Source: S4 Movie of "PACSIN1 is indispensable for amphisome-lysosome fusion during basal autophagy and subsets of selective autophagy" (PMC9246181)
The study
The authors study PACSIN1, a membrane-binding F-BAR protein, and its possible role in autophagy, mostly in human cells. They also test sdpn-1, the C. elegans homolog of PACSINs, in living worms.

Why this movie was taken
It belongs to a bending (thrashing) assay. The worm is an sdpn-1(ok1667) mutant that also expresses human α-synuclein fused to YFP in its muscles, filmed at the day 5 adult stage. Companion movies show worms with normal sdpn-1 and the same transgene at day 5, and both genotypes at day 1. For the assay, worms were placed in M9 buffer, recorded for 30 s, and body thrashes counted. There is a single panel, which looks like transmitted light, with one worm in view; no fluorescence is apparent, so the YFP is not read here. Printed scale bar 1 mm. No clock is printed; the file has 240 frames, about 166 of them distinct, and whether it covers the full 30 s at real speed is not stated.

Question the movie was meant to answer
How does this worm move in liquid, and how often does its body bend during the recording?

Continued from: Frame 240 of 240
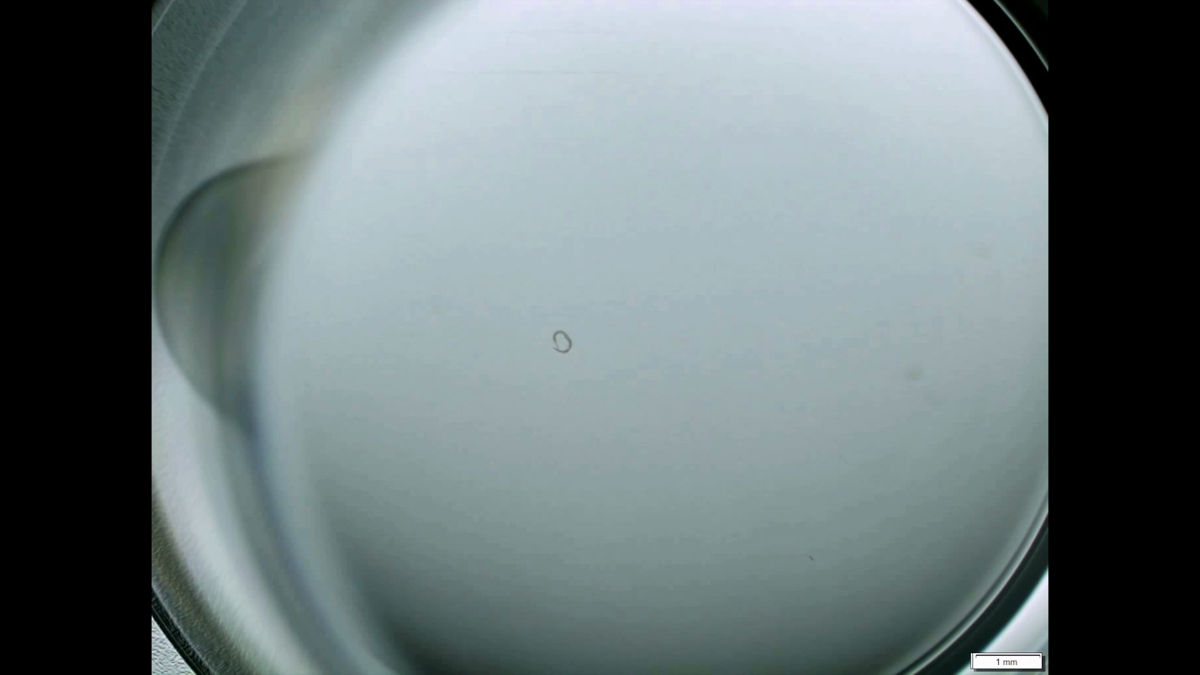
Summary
A worm swims when motor neurons contract muscle on one side while the other relaxes, then swap sides as a wave passes along the body. This day 5 mutant still does this, but slowly and with long coils between bouts. It stayed bent to one side in frames 1–23, closing into a ring at frames 5–11, and crossed over at frame 24 (about 3 s if the file spans 30 s). Linked bends followed until about frame 53. It then stayed on one side until about frame 90, as a closed ring from frame 66 to 83. A long swimming bout ran from frame 90 to 216, slow at first (crossings about 1.6 s apart before frame 129), then faster (just under 1 s apart by frame 174), and it ended curling into a third coil. The file skips and then repeats images every 12 frames, as do the companion movies, so brief freezes and sudden flips are not the worm's own. The long coils are real, because distinct images within them show the body still coiled. Bends stayed deep and there was no steady decline.

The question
The movie answers this largely. The worm moves by deep bends that start at one end, probably the head, and travel to the other, interrupted by three long one-sided coils. Its midbody changes side 18 times, about nine full bends; a very fast bend hidden in a skip could have been missed. During swimming, crossings average about 1.2 s if the file spans 30 s.

The day 5 companion with normal sdpn-1 changes side 30 times in a file of the same length, about 1 s apart, without closing into a ring. The mutant's lower count thus comes partly from slower strokes and partly from coils. Both day 1 companions bend more often, roughly 35 to 45 times. These are single worms, the true frame rate is unknown, and the movie does not read α-synuclein, so it cannot show why this worm is slow.

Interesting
First, the worm coils repeatedly, and all three long coils bend to the same side unless it rolled over. This could mean prolonged excitation of one side, weak GABAergic inhibition, or altered synaptic vesicle recycling. Coiling is not special to this genotype: the day 1 companion with normal sdpn-1 also closes into a ring briefly, and curling rises with age in wild-type worms (PMC4102393). I am fairly sure of the coiling, not of its cause. Test it by scoring coils in all genotypes, imaging calcium in motor neurons and muscle, and restoring sdpn-1 in each tissue separately.

Second, the worm gained little distance: its centre ends only about 1.1 mm, roughly one body length, from its start, having moved mainly toward the leading end. Coils and slow strokes could waste thrust, though ordinary swimming in place could also explain this. I am moderately sure of the displacement. Tracking curvature along the midline at a known frame rate would measure wave speed and delay.

Third, this worm is about 1 mm long by the printed scale, against about 1.25 mm for the day 5 companion with normal sdpn-1. It could reflect poorer growth or feeding, or simply variation between animals. My confidence in the two lengths is fair, in a genotype effect low; measure many immobilised siblings and controls.

